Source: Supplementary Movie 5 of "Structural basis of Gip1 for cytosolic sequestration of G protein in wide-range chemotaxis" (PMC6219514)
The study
The authors solve the crystal structure of the part of Gip1 that binds heterotrimeric G proteins, make mutants based on it, and test them in the social amoeba Dictyostelium discoideum, whose developed cells sense the chemoattractant cAMP through a G protein-coupled receptor.

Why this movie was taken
It is one of a set of micropipette assays on cells lacking the gip1 gene (gip1Δ) that carry an empty vector, normal Gip1 or a mutant Gip1. Here they express Gip1-GFP-Flag with aspartic acid 208 changed to alanine (D208A). A pipette filled with 100 µM cAMP, entering from the right with its tip near the centre, releases cAMP under constant pressure to form a gradient. It is a single greyscale transmitted-light view; no fluorescence is shown, so no marker can be read. Images are 1 min apart for 120 min (120 frames). Scale bar 50 µm.

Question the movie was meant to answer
How do cells with this Gip1 mutant move and distribute themselves in the cAMP gradient over two hours, at different distances from the pipette tip?

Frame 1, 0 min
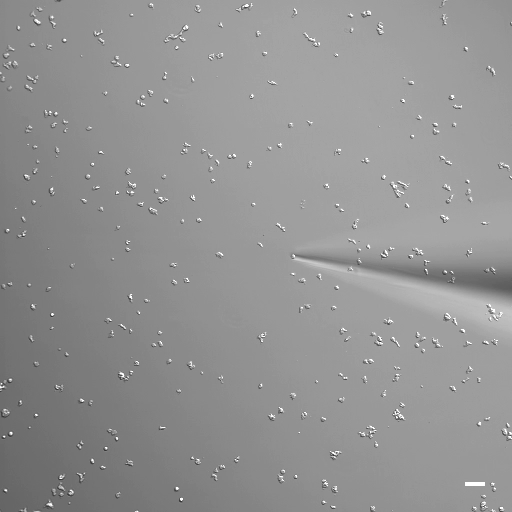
Developed Dictyostelium amoebae sit singly and in small groups on the substrate around a pipette that supplies cAMP, the signal starving cells normally use to gather. In wild-type cells, cAMP binds the receptor cAR1, which activates the heterotrimeric G protein Gα2βγ. Ras, PI3K and other pathways then drive actin assembly on the up-gradient side while myosin II contracts the rear. From other work, Gip1 holds part of the G protein pool in the cytosol and regulates its supply to the membrane, and cells without it steer poorly when cAMP is high. Here the only Gip1 carries D208A in a protein built to hold G proteins, so the assay asks whether this version restores steering both near the tip, where cAMP should be high and receptors could approach saturation, and farther away, where it is lower.

The population does not yet look organised by the gradient. Cells are scattered on all sides, with no cluster at the tip and no shared orientation toward it. Many are compact or rounded; others are irregular or short and elongated, so polarity is modest and mixed. The small clumps and short chains probably reflect adhesion acquired during development or chance contact. One frame cannot show motility, so this distribution is the baseline.

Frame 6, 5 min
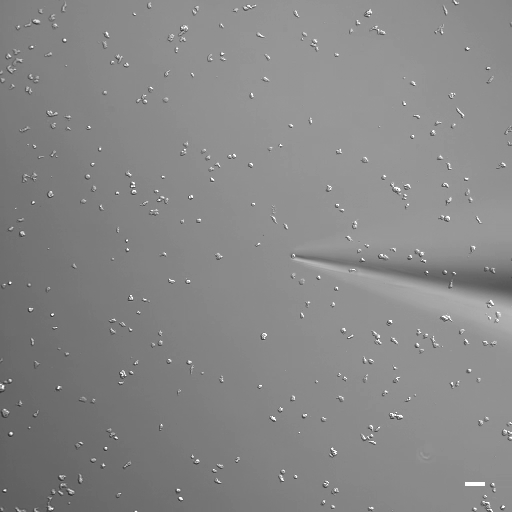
The cells are motile, but they are not yet steering as a population toward the cAMP source. Most keep extending and withdrawing short protrusions while shifting by about a body length or less. One of the faster cells, on the side opposite the pipette shaft, travels tens of micrometres obliquely away from the tip, so the motor machinery works even where direction does not follow the gradient. The few cells just beside the tip stay compact and almost in place, and none gather there.

Several clumps and short chains loosen or rearrange, and some cells far from the tip elongate, with their axes pointing in different directions. Contacts between cells therefore seem weak and reversible, and local actin activity is probably still spontaneous. Five minutes is too short to call this a steering defect: the gradient may still be spreading, and cells near the tip could be rounded by a sudden cAMP rise, by receptor saturation or simply by low motility.

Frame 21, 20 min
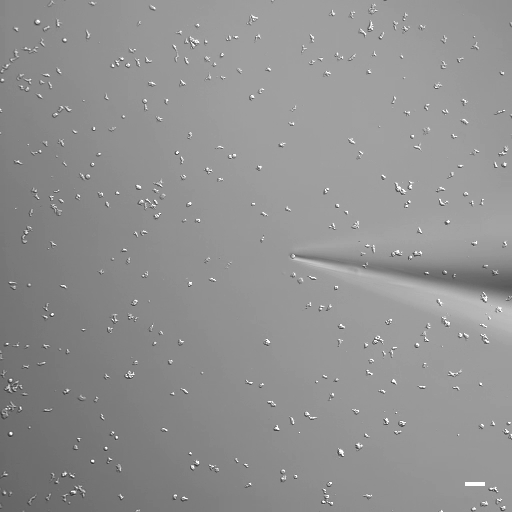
The outer population is becoming more polarised and appears to be moving inward, while cells close to the tip still barely respond. Many outlying amoebae that were compact are now elongated or branched. On the side opposite the pipette shaft, elongated cells enter past the field edge from about 10 min and fan out into the field, and more cells also come in from the top. Entry from two sides fits early chemotaxis up a gradient that has now spread outward, although random dispersal from dense groups outside the field could contribute.

Inside this zone the response is weak: several rounded cells and pairs hold their positions, and the few beside the tip stay compact without gathering. Farther out, receptor occupancy is probably low enough for differences across the cell to bias actin. Nearer in, high cAMP may exceed the range over which D208A cells can steer, but poor motility or incomplete development of those particular cells would look similar.

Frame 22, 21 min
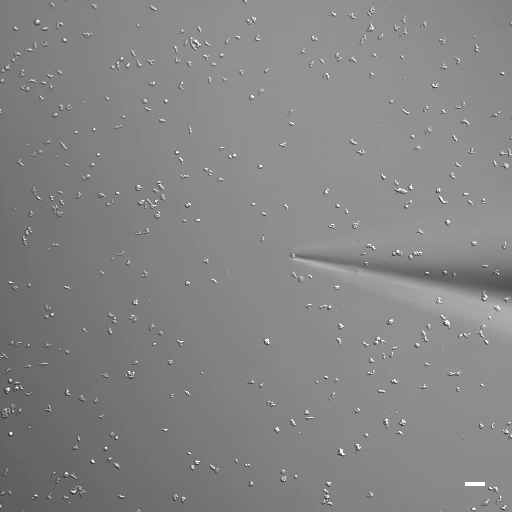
Over this minute the outer cells mainly remodel their protrusions, but the little ground they gain is biased toward the cAMP source. On the side opposite the pipette shaft, one straight, elongated cell becomes forked and several compact cells grow two or three arms. Their new arms point in mixed directions, yet among outer cells about three times as many shift more than 5 µm inward as outward, and the average gain is between 1 and 2 µm. Competing actin-rich pseudopods probably form and retract within this minute, with the cAMP gradient weakly affecting which ones persist. The bias is small for each cell, but across the population it supports the inward drift suggested at 20 min.

Some contacts loosen, including one pair that separates, while a compact clump keeps its place as its members rearrange. Smooth, round cells nearby stay put, so responsiveness varies even at similar distances from the source, perhaps through differences in development or health. Cells beside the tip still do not gather.

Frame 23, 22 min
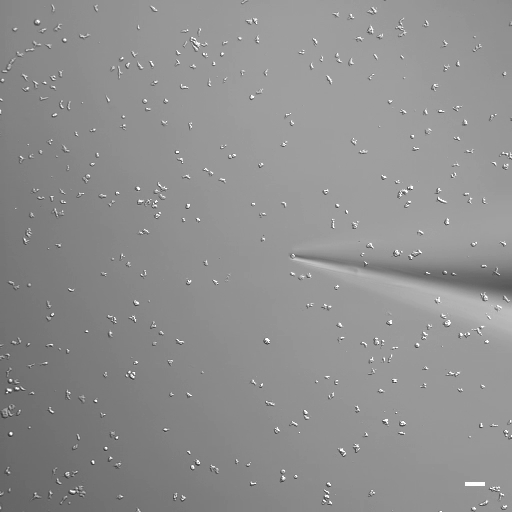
The outer cells keep turning over their leading edges with little net travel. On the side opposite the pipette shaft, two forked cells have each become a single elongated body, while a cell that was simply elongated now branches. This fits pseudopods competing until one wins, probably as Ras- and PI3K-driven actin assembly concentrates in it and myosin II helps withdraw the loser.

A few cells near that edge advance about 10 µm roughly toward the source, while others barely shift or round up. Across all outer cells, inward steps still outnumber outward ones about three to one, so the inward bias is weak for each cell but consistent in the population. In the far corner above them, several cells lie nearly end to end in a curved chain that was already loosely in place at 20 min. This could be the start of streaming, in which developed cells follow cAMP released by those ahead, or just chance contact; the chain would need to persist and move together to show streaming.

Cells beside the tip stay compact, shift only slightly and do not gather.

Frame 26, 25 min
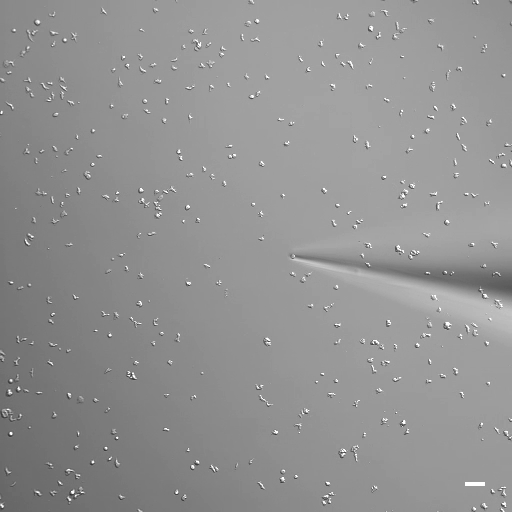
The outer amoebae keep drifting toward the cAMP source, but slowly, because most of their protrusion still goes into changing shape. Over these three minutes outer cells gain about 3 µm inward on average, and about three times as many move more than 5 µm inward as outward. The bias is also present opposite the shaft, so the drift suggested at 20 min continues. The curved chain in the far corner opposite the shaft has broken into separate, differently oriented cells. It therefore did not develop into a lasting stream, and chance or brief contact now explains it better than sustained cAMP relay.

In the zone beneath the pipette, most cells and clumps change outline while shifting by a body length or less. One row of touching cells separates, whereas the large rounded clump near the shaft stays in place. Farther below the tip, cells come together into a loose, nearly end-to-end group, with at least one apparently moving away from the pipette. Local attraction or random encounter could explain this. Actin remodelling and weak adhesion are evidently working, so inefficient directional bias is a plausible limit, although variable development remains possible.

Cells beside the tip still reshape and rearrange slightly without accumulating.

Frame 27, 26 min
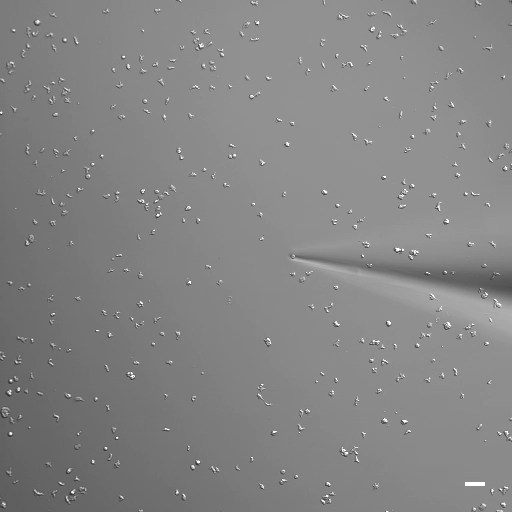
The D208A cells are mostly changing shape rather than travelling. In the outer zone opposite the shaft and below the tip, several simple bent or elongated cells grow extra arms, while one neighbour swings its long axis to a new direction and another, flat and faint a minute ago, stretches out. Their centres generally shift by less than a body length. A few edge toward the source by roughly 5 µm, but others stay put or move elsewhere. Actin-rich pseudopods are evidently starting at several places around each cell, probably without one becoming dominant long enough to carry the body forward.

A clump in this zone pulls in its protruding cell and becomes compact, so its contacts hold for now, as does the loose end-to-end group below the tip. Smooth, round cells remain inactive.

A similar branching episode occurred at 21 min. Pulsed cAMP from neighbours could cause such a recurrence, but not all cells change together, so unsynchronised pseudopod turnover explains it as well. Cells beside the tip still do not gather.

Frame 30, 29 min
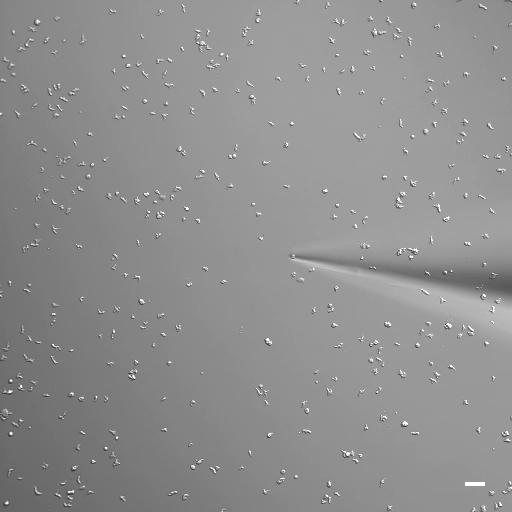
The D208A cells now convert some of their protrusion into travel in the outer zone, but the zone around the tip remains unresponsive. Opposite the shaft, several branched or compact cells become elongated, and a few advance steadily about 10–20 µm with a component toward the source. One pseudopod probably dominates long enough to carry these bodies forward. A neighbour instead crawls about 25 µm roughly parallel to the field edge, so cAMP bias is still loose for individuals. Across the outer population it holds, however: cells gain about 3–4 µm inward in these three minutes, and nearly three times as many move inward as outward.

Nearer the tip, most cells barely shift and none gather; saturation or low motility both still fit. One faint, ill-defined object slides smoothly at roughly 25 µm/min along a path that mostly curves around the tip. It is probably debris or a loose cell carried in the fluid above the substrate, so it says little about crawling.

Contacts keep changing: the loose group below the tip draws together, one clump loosens while another rounds up, and two cells above the shaft meet. These local encounters do not yet form streams.

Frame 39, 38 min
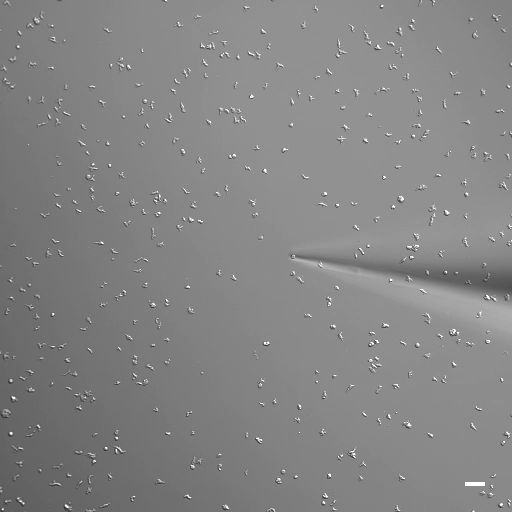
The D208A cells in the outer zone are now sustaining their travel better, with a bias toward the cAMP source that weakens closer in. Opposite the shaft, two cells at the inner margin of the population persist for several minutes, covering roughly 35 and 50 µm with a component toward the tip, about 4–6 µm/min. Some cells above the tip also appear to shift inward. This strengthens the inward drift suggested at 20 min, and probably means that shallow receptor occupancy can stabilise one pseudopod long enough to carry the body. Many neighbours still branch, turn or stay put, so steering is loose.

Beside the tip, cells reshape and one shifts by about 25 µm, but none gather. Saturating cAMP that D208A cells cannot read remains likely, though low motility is not excluded.

Contacts keep forming and breaking: below and opposite the shaft, a spaced row of cells draws into a cluster while a nearby clump opens into a short chain and then loosens. Neither becomes a travelling stream.

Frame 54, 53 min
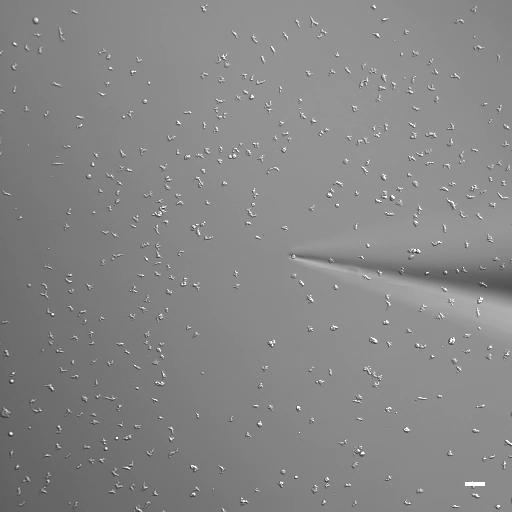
The D208A cells in the outer zone now clearly migrate inward as a population, but those nearest the tip do not follow. The far corner opposite and above the shaft thins out, while cells coming from above shift toward the source by several tens of micrometres. They gather into a loose, broad arc roughly 300 µm from the tip, extending above it and along the side opposite the shaft. Inward movement in so many cells from several sides is not explained well by random dispersal.

The pace falls with nearness to the source. Opposite the shaft, cells beyond about 280 µm net roughly 4 µm/min inward, those at 230–280 µm little more than 1 µm/min, and cells within 200 µm little or nothing. Probably low receptor occupancy still permits steering, whereas higher cAMP nearer the tip slows it, as expected if D208A leaves Gip1 function impaired. The inner margin itself has advanced about 35 µm and is still moving, so the arc may simply not have arrived yet. The few cells beside the tip and the smooth round cells barely move, so low motility remains possible for those.

A clump in the outer zone opposite the shaft disperses into separate cells, and no streams form, so individual steering probably drives most of the drift.

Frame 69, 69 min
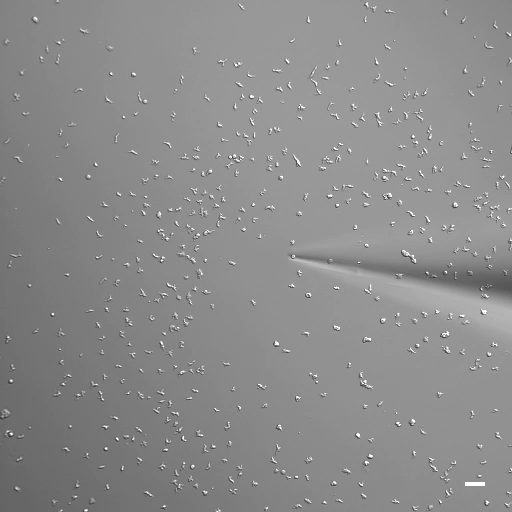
The D208A cells opposite the shaft now advance on the source as a broad front. Its dense inner edge shifts inward by roughly 90 µm, to a little over 200 µm from the tip, while the outer zone empties. Cells at the edge net about 2–3 µm/min and those farther back about 5 µm/min, so the edge advances partly because followers catch up and fill it. Cells above the tip also shift inward. Smooth round cells among the migrants stay put, which argues against flow or stage drift.

Individuals still branch and turn, so gradient sensing probably biases which pseudopods last rather than enforcing a single front. Rows of touching cells along the advancing margin and behind it break up within minutes, so no stream forms.

The gap before the tip remains sparse, and the few cells beside it reshape without accumulating. Steering clearly works in the outer gradient; whether high cAMP stops it closer in depends on whether this front keeps advancing.

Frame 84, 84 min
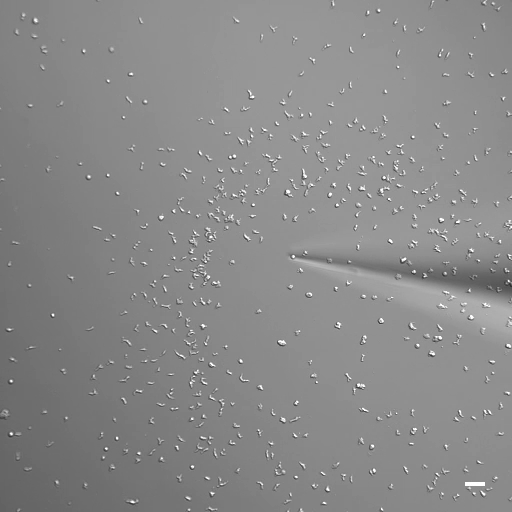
The D208A front now slows as it nears the cAMP source while cells behind keep arriving, so the migrants pack into a dense arc. Opposite the shaft, the inner edge advances about 30 µm in 15 min, or 2 µm/min, to about 190–205 µm from the tip. Cells 350–450 µm away still net about 5 µm/min inward, and the outer zone keeps emptying. Above the tip the inner margin moves farther, by roughly 20–45 µm to about 175–185 µm, so the space ahead of it begins to fill.

The slowed cells still branch, turn and exchange contacts, so their actin machinery is working and a general motility failure is unlikely. They do cover only about half as much ground per minute as cells farther back, so reduced travel contributes as well as weaker steering. More probably, higher cAMP leaves D208A cells less able to read the difference across their bodies and keep one pseudopod dominant, as expected if Gip1's regulation of the G protein supply is impaired. Crowding, or cAMP released by the packed cells themselves, could contribute.

Short rows along the margin form and merge into the band without streaming. The few cells beside the tip still do not gather.

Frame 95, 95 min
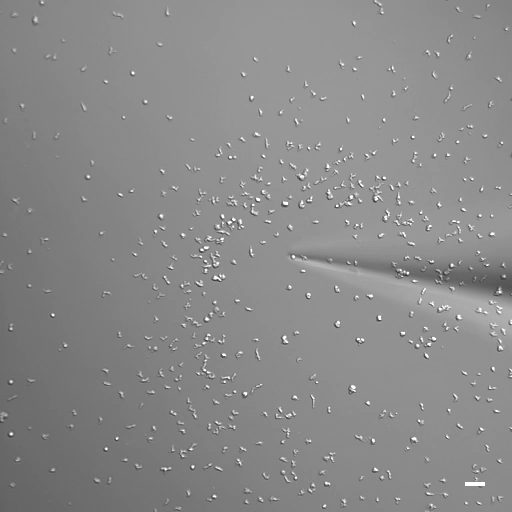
The D208A cells nearest the cAMP source keep creeping inward, but far more slowly than the outer cells that are still steering in, so the arc tightens and spreads around toward the shaft side. Opposite the shaft the dense inner edge gains about 15–20 µm in 11 min, under 2 µm/min, to about 180 µm from the tip. Above the tip the inner margin gains a further 20–30 µm, to about 145–160 µm, and the outer part of the band shifts inward behind it. Cells along the shaft also drift tipward and cluster about 270 µm from it.

A front that slows this much while its followers still net about 4 µm/min looks like a graded limit rather than a fixed barrier. Higher cAMP probably saturates the response these cells can mount, fitting impaired Gip1 function. Many cells at the inner edge look compact, although others still branch and change neighbours. A few elongated cells do enter the gap, so the limit also varies between cells. Crowding alone explains it poorly, since open space lies ahead.

Cells beside the tip still barely move.

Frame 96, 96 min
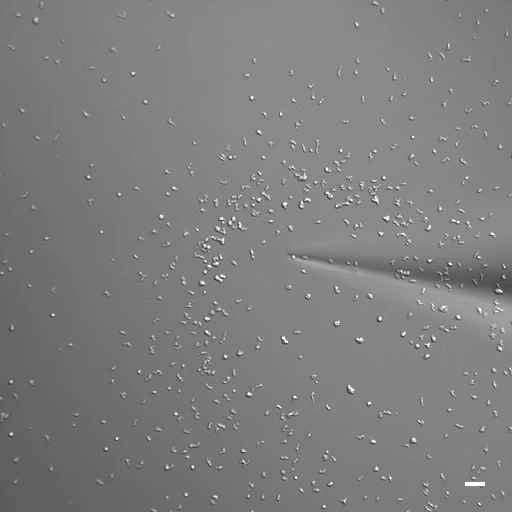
The outer D208A cells are still steering toward the cAMP source, while those at the inner edge keep remodelling without gaining ground. Opposite the shaft, many of the scattered cells behind the arc shift about 5–20 µm in this minute, mostly with a component toward the tip. Smooth round cells among them stay fixed, so this is crawling rather than flow or stage drift. The travel accompanies continued shape change: some elongated cells shorten and compact ones branch, probably as actin-rich pseudopods compete with only a loose cAMP bias.

At the dense inner edge, neighbours rearrange and one chain draws into a tighter cluster, but the margin does not measurably advance. Ahead of it, one elongated cell in the gap rounds up and another hardly moves. Active cells that go nowhere near the source still fit a gradient-reading limit at higher cAMP better than motor failure, though one minute adds little to that case. Cells beside the tip remain in place.

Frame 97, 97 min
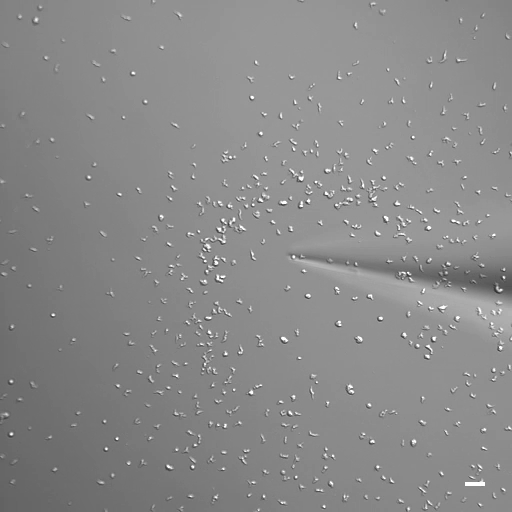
The outer D208A cells are still biasing their crawling toward the cAMP source, while the arc nearer the tip stays active but moves much more slowly. Opposite the shaft, many scattered cells advance about 5–15 µm, mostly with an inward component, and several above the tip shift inward by a similar amount. One compact outer cell sprouts arms as it advances, so protrusion choice is probably weighted by the gradient rather than locked to it.

At the dense inner edge, one ring-like cluster opens into a loose, roughly linear group, and a short row just behind it separates. The margin gains no clear ground in this minute, although cells 120–220 µm from the tip shift inward by about 2 µm on average, against 5 µm at 350–500 µm. In the gap, the elongated cell nearest the tip hardly moves, and another lower down grows extra arms without travelling. Their motor machinery is evidently working, so this again fits weak gradient reading at higher cAMP, although one minute cannot test that. Cells beside the tip stay put.

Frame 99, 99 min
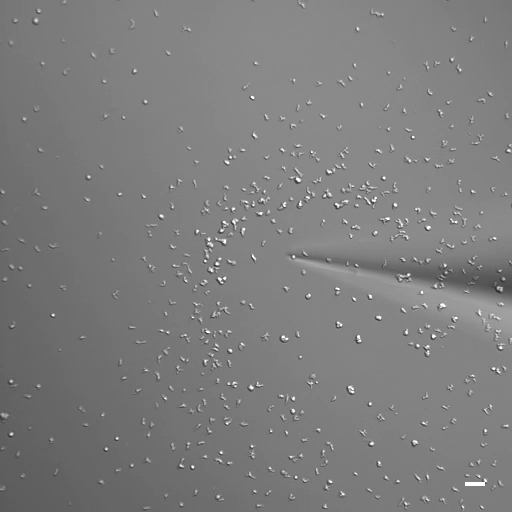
The outer D208A cells are still converting gradient sensing into inward crawling, and where one protrusion dominates they now move fairly fast. Behind the arc opposite the shaft, one isolated cell lengthens along its path and travels about 20–25 µm toward the source in two minutes. Two nearby cells also stretch toward the arc and advance about 15–25 µm. A branched cell farther out covers only about 15 µm while its arms keep changing. Probably, shallow receptor occupancy lets Ras- and PI3K-driven actin assembly concentrate in one up-gradient pseudopod, and competition among arms costs speed.

Closer in, the same remodelling yields less advance: cells 120–220 µm from the tip net under 2 µm/min inward, about half the outer rate. In the lower part of the arc, a chain of touching cells bunches into a ring-like group by 98 min, then loosens into separate cells, so contacts still turn over without streaming. The elongated cell in the gap nearest the tip stays put, and cells beside the tip barely shift. Progress toward the source is therefore still strongly reduced closer in, but not abolished.

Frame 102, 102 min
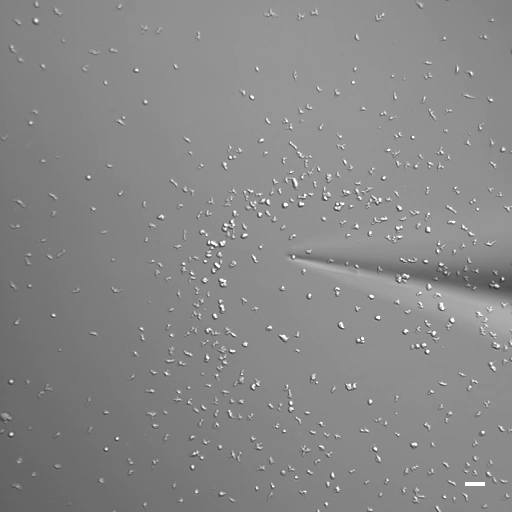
The outer D208A cells keep reading the gradient well enough to crawl inward, while inner cells remodel and creep. Far behind the arc, opposite the shaft, two isolated cells travel about 25–30 µm in three minutes, mostly toward the source. One bends and straightens again on the way, so its front is probably rebuilt repeatedly with a shared bias. A branched neighbour reshapes with almost no travel, and smooth round cells stay fixed.

At the dense inner edge, a branched group draws into a compact pair and the margin gains about 5 µm or less, although cells 120–220 µm from the tip still net about 2 µm/min inward. A curved chain just behind it forms, then loosens into separate cells. Short rows also appear above and below the tip, the lower one roughly aligned with it. Local attraction or chance contact could produce these; only persistence and joint travel would indicate streaming.

One cell below the tip moves about 20–25 µm inward and compacts, so the limit remains soft. The elongated gap cell stays put, and cells beside the tip still do not gather.

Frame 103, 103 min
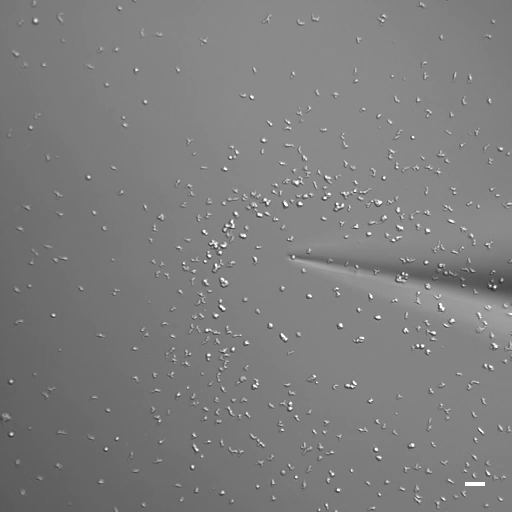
The outer D208A cells keep biasing their crawling toward the cAMP source, but the bias acts on protrusions that are still loosely steered. Far behind the arc, opposite the shaft, several isolated cells advance about 10–17 µm with an inward component. One of them swings its long axis toward the arc as it moves, probably because an up-gradient pseudopod has outcompeted the others. A nearby cell instead slips about 20 µm away from the tip, and another forks without travelling, so each minute's direction remains partly random.

At the inner edge the margin gains nothing measurable, although contacts and outlines still change. The row below the tip loosens, which favours brief contact over streaming. The one above persists but bends without travelling together. The elongated gap cell shortens in place, and cells beside the tip hold position, so the limit closer in is unchanged.

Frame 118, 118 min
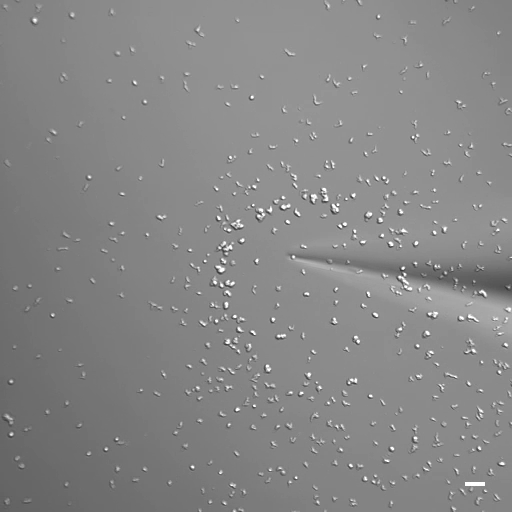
The D208A cells far from the source keep steering inward, but closer in they slow sharply, so the arc condenses into a narrower, clumpier band. Opposite the shaft, the zone just behind the arc thins, and the lower part shifts tipward by roughly 30–50 µm. The dense inner edge gains only about 10–20 µm in 16 min, to about 150–160 µm from the tip, so its creep has fallen to about 1 µm/min or less. Cells 280–450 µm away still net 4–6 µm/min.

Many cells at the inner edge are now compact and bunched. High cAMP probably leaves them too little readable difference to sustain one dominant pseudopod, with adhesion holding neighbours together. Crowding may add to the slowing, but open space still lies ahead.

In that gap, most cells reshape within about 15 µm of where they were, and none accumulate at the tip. A clump by the shaft opens into a short chain, so contacts remain reversible. D208A thus appears to support long-range steering but not gathering at the source, although judging how much Gip1 function it retains needs the companion strains.

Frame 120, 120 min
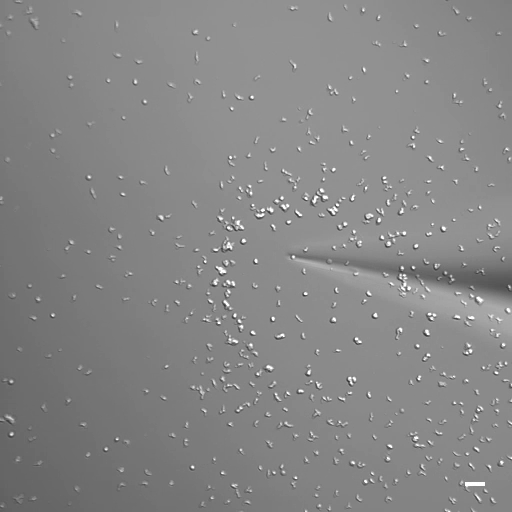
The D208A cells finish as they were: outlying cells are still crawling up the gradient, while the arc around the source holds short of it. Far opposite the shaft, several scattered cells shift about 10–25 µm in two minutes, mostly with an inward component, and smooth round cells among them stay fixed. The dense inner edge gains nothing measurable, still about 150–160 µm from the tip, although its clumps keep changing shape.

In the gap, one faint cell below the tip stretches and appears to move about 25 µm inward by 119 min, then slows. Most others there reshape in place, so high cAMP probably blunts steering without abolishing motility. The clump by the shaft spreads into a row across it, and cells farther along form an open ring; neither travels as a stream.

Over two hours, recruitment from afar without gathering at the tip suggests D208A leaves Gip1 function impaired at high cAMP, but only the null and normal-Gip1 strains can establish how much.

